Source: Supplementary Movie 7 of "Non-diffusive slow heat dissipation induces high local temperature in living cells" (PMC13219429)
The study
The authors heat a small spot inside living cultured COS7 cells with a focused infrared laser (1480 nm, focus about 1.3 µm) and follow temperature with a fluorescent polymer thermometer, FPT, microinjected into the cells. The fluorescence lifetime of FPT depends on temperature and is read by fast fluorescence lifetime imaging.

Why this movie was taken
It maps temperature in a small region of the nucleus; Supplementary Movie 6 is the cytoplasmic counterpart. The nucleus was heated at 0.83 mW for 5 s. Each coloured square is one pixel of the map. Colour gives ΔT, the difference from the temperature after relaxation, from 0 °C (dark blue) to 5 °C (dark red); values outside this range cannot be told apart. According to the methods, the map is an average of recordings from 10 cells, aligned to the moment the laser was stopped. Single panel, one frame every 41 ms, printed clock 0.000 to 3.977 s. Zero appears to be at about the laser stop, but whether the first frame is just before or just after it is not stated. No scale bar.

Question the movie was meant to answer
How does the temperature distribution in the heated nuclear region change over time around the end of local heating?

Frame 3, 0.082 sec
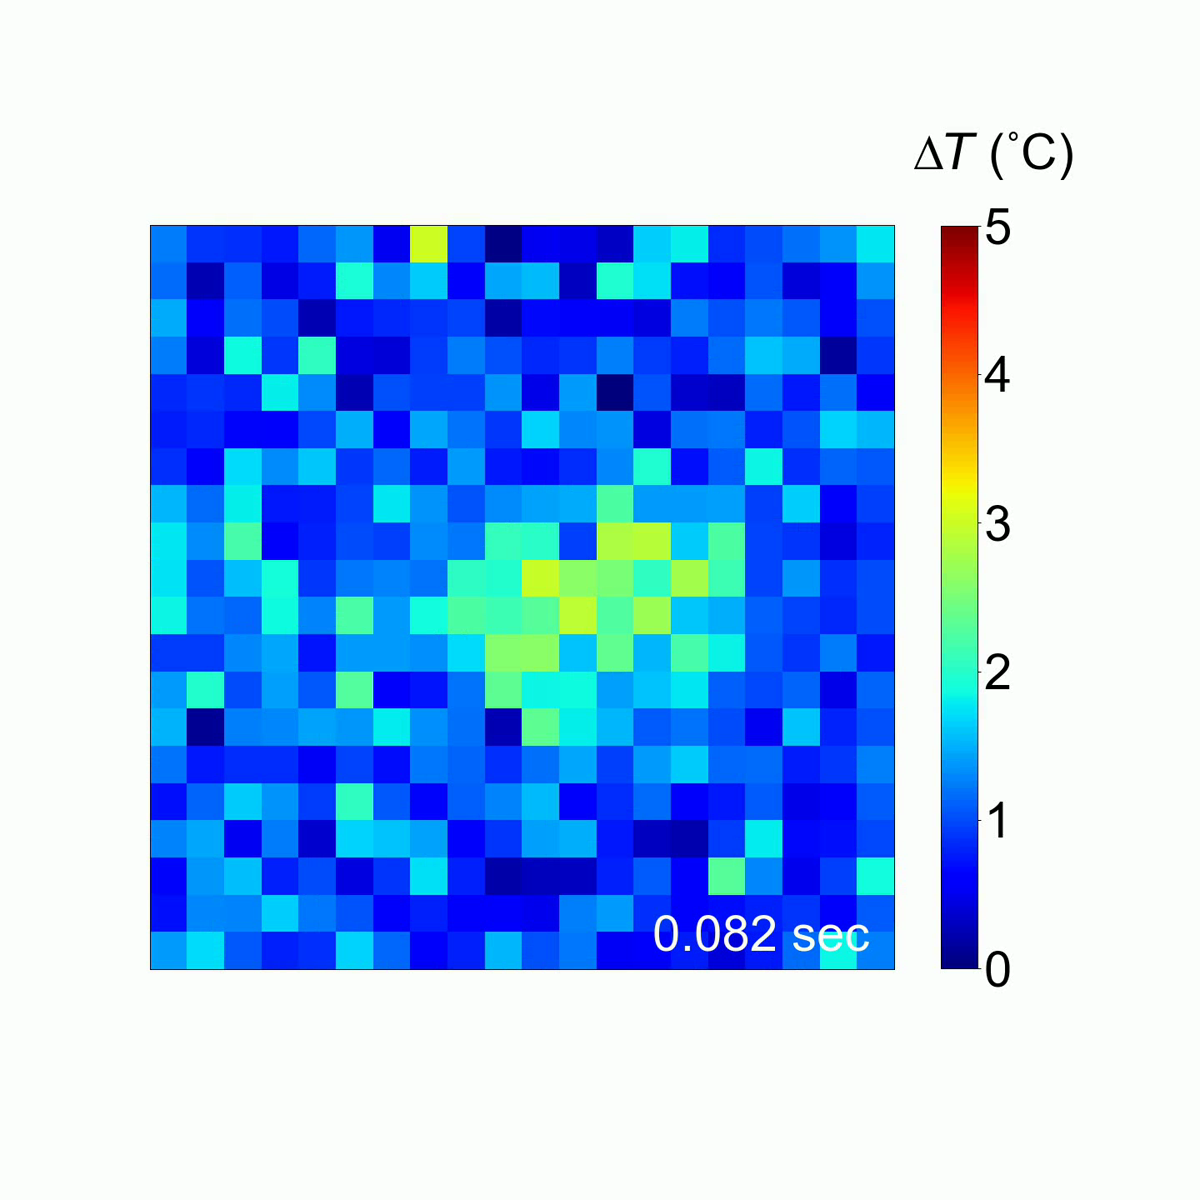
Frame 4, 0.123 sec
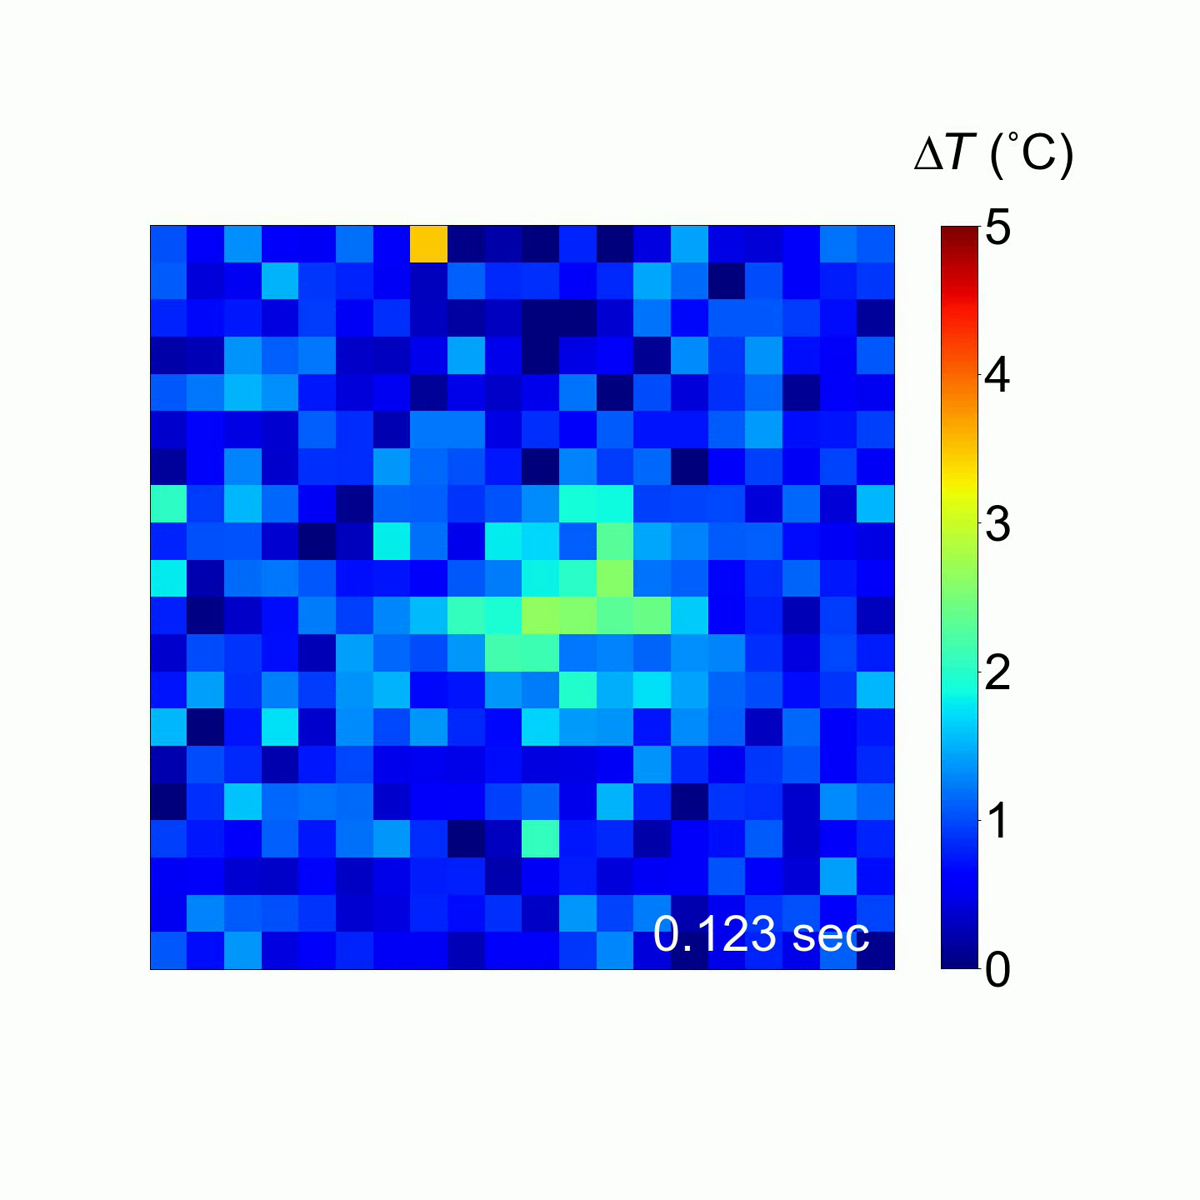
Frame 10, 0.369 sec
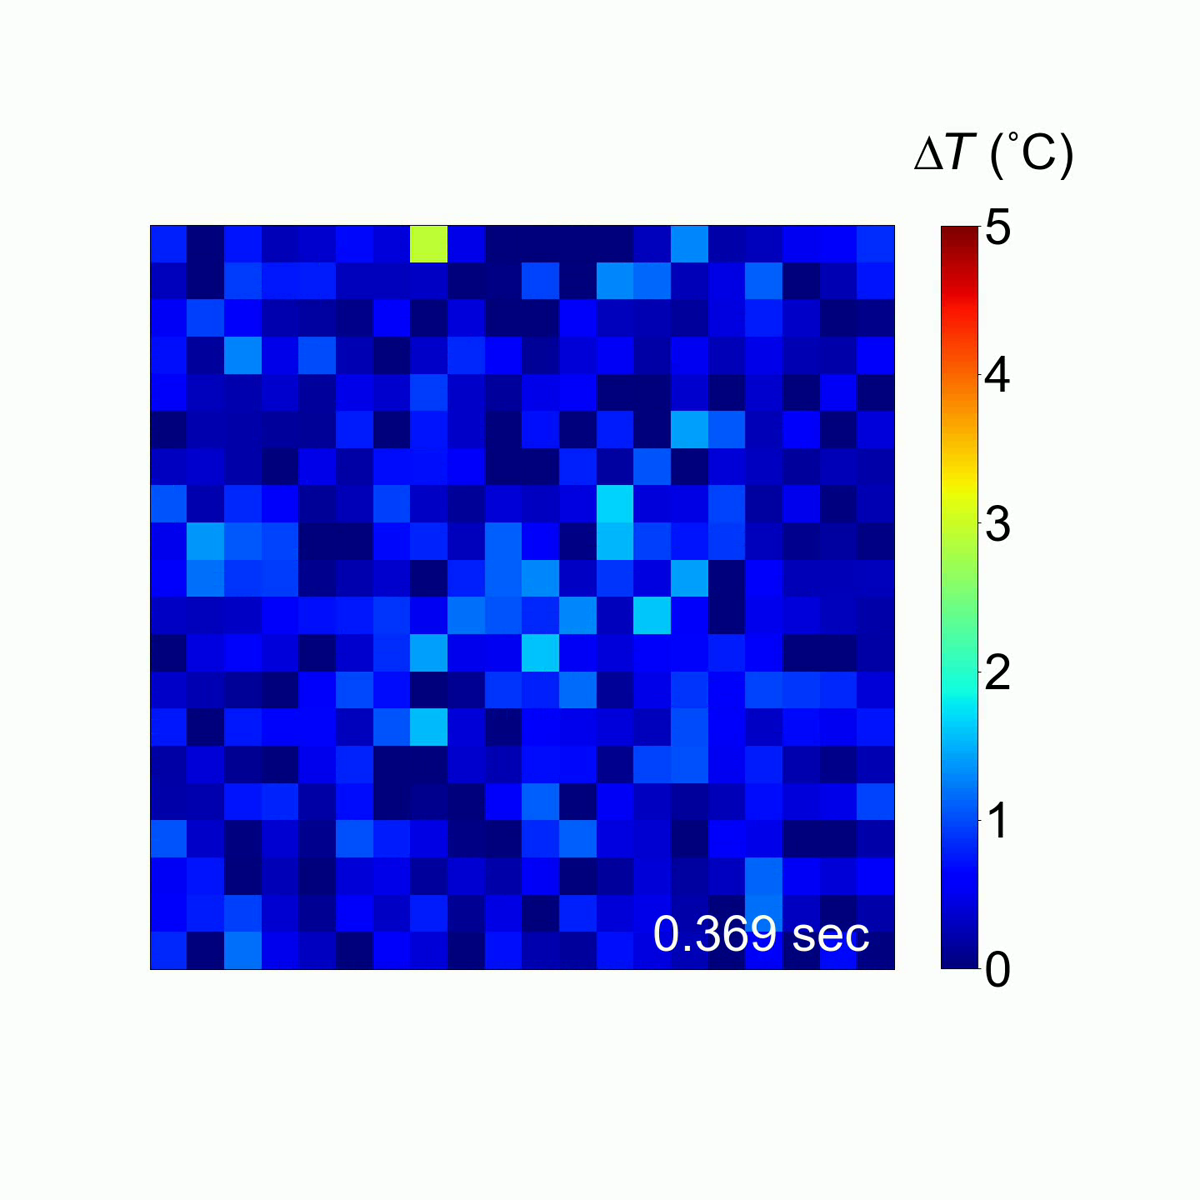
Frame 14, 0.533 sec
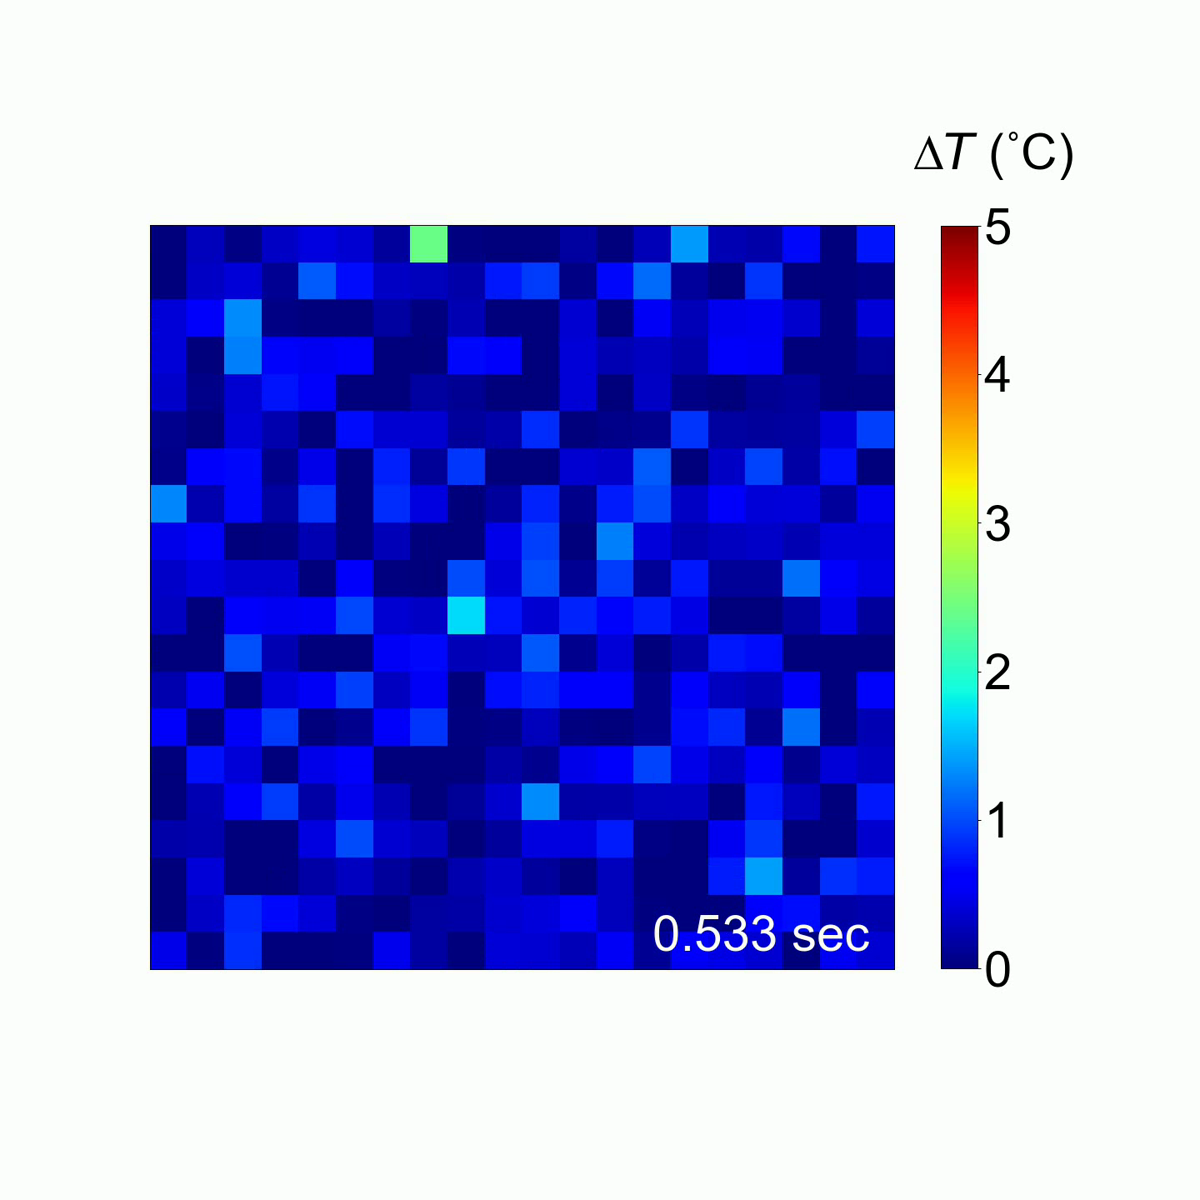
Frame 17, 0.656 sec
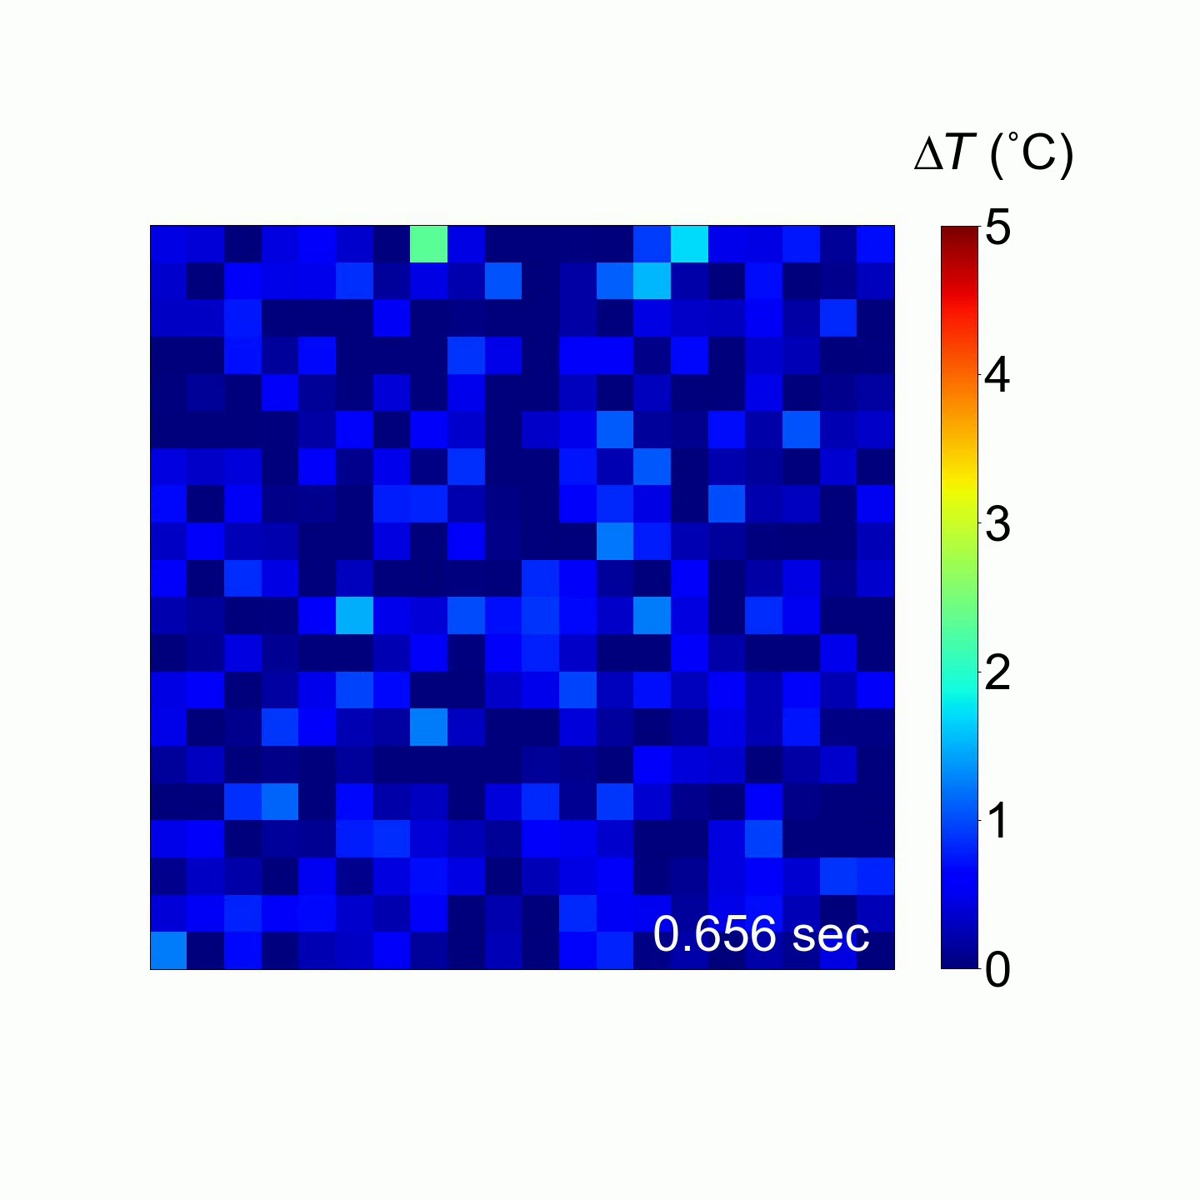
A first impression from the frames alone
Local excess and broad warming fade almost in proportion, as if one profile were simply scaled down. Seen in frames (averages from the notes): the focal excess over the periphery is about 1.5 vs 1.0 °C at 0.082 s, 1.1 vs 0.7 at 0.123 s, 0.5 vs 0.36 at 0.369 s, 0.3 vs 0.25 at 0.533 s, about 0.25 vs 0.2 near 0.9-1 s and 0.15 vs 0.1 near 1.6 s. The ratio stays at roughly 1.2-1.6 while both fall about tenfold. Both also roughly follow the conduction form expected after 5 s of point heating, 1/sqrt(t) - 1/sqrt(t+5). The notes treated them as two components with separate causes, and independent processes would have no reason to keep a fixed ratio. Inference: one time course may be scaled differently at the focus. Either FPT there responds more steeply (about 2-2.5 times) to the same broad cooling, because heating changed FPT or its surroundings, or every position shares one slow FPT response to the earlier profile. Either could give a lasting warm spot without locally stored heat. Locally released heat that also feeds the surroundings is another option. Clipped negatives and small late values make the ratio uncertain.

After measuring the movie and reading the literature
Warm spot and surroundings fade almost together
In the one averaged nuclear movie, the warm spot and the mild warmth around it fade in a roughly fixed proportion for about half a second to a second after the laser stops, but the one comparable cytoplasm movie does not hold that proportion, and the cause of either part was not tested directly.

First, the limits. The proportional fading appears in 1 of 2 comparable maps, each already averaged over 10 cells, and no direct test of cause could be run: that needs unclipped per-cell data, uniform warming after local heating, or the same beam in bulk thermometer solution.

In the nuclear map, a micrometre-scale warm spot sits on a mild warmth across the field. After allowing for values clipped at zero, the focal excess is 1.2-1.6 times the peripheral warming from 0.08 to about 1 s while both fall five- to sixfold. Strict proportionality is not rejected. It is well constrained only to about 0.5 s. At 0.041 s the ratio is lower (0.98), although that frame is probably unsynchronised with the shutter.

The inference that one time course is merely scaled is not supported. In the cytoplasm map the ratio is lower and drifts down, though with few focal pixels. Per milliwatt, and at matched distance, the broad warming agrees between the two maps for the first 0.3 s, then separates (0.68-0.80 after 0.7 s); the focal excess is 1.4-3.1 times larger in the nucleus. A steeper polymer response at the focus should show during heating, but the plotted centre/periphery ratio is then about 1.9, against 2.3-2.8 afterwards. Probe saturation or a compartment-specific gain is not excluded. A uniformly slow polymer is disfavoured by its <9 ms response and by Rhodamine B in whole cells.

The broad part may be ordinary conduction from water heated along the whole beam. For: the nuclear curve has that shape, the published duration dependence is roughly reproduced, and heating only the outside medium gives a slow tail. The authors' model has no heat outside a 0.65 um sphere. Against: the cytoplasmic fit is poor, Movie 5 prefers one exponential and Movie 3 hardly distinguishes them, the simple amplitude estimate is 2-4 fold too small, and liposomes cool fast. It is a proposal, not a result.

The focal excess would be erased by conduction in microseconds, so its cause is open. Movie 5, one cell at coarser resolution, shows no lasting focal excess, and its focus even falls below the ring.

The paper plots both nuclear curves (Fig. 5b) and shows size-independent relaxation in cytoplasm (Fig. 4e), but the text and figures opened give no ratio. Supp. Fig. 22, a HeLa mapping, was not opened.

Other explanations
1. Fixed steeper FPT response at the focus (gain about 2.3-2.8), about 15%. For: near-constant E/P in the nucleus (1 of 2 maps); a different gain per compartment is not excluded. Against: the plotted centre/periphery ratio during heating is only about 6.3/3.3 = 1.9 (read by eye, Fig. 5b), while a gain of 2.3-2.8 plus any real gradient gives more; cytoplasmic ratio drifts; decay curves at the heating centre match medium heating and the control copolymer is silent. Saturation of FPT or a gain acquired at the stop could rescue it. The direct test, uniform warming after exposure, is not in the material I opened.
2. One slow FPT response everywhere, about 8%. Against: response <9 ms; Rhodamine B gives the same whole-cell decay. The Rhodamine test does not clear the focus.
3. Local slow heat release that also feeds the surroundings (authors' non-diffusive dissipation), about 17%. For: common time course, larger and longer nuclear signal, liposome contrast, later difference in P between compartments. Against: equal early P per mW despite twofold different excess.
4. Clipping or baseline, about 5% overall: 0.08-0.25 s is nearly unclipped, but points after ~0.6 s cannot be defended.

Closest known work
PMC13219429 (source, opened): nearest. Same experiment; Fig. 4e size-independent relaxation, Fig. 5b centre/periphery curves. Left as new: the nuclear focus/periphery ratio with errors, its failure in the cytoplasm movie, and the comparison with a conduction term for the whole heated beam. PMC11609584 (opened for passages): review of IR spot heating; no focal/peripheral decay ratio in the passages returned. PMC9434161, PMC12821019, PMC10220034, PMC5942359: search openings only, not opened; no such ratio in the openings. Three searches only, so absence in print is weakly tested.

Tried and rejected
Uncorrected means: clipping biases late values upward (periphery 0.22 against 0.10 C near 1.7 s). Hot pixel (row 0, col 7) and clock-covered pixels excluded. Comparison by pixel number: pixels are about 0.33 and 0.47 um (scale bars by eye), so redone at matched um. Single exponential with baseline for nuclear P: chi2 159. Predicting Movie 3 amplitude from Movie 5: only rough. Absolute P from a beam-cone model: 2-4x too small. Lasting focal excess in Movie 5: absent. No formal width fit was made: the outer ring's share of the excess fell rather than rose (from a check values), so "no widening" is descriptive.

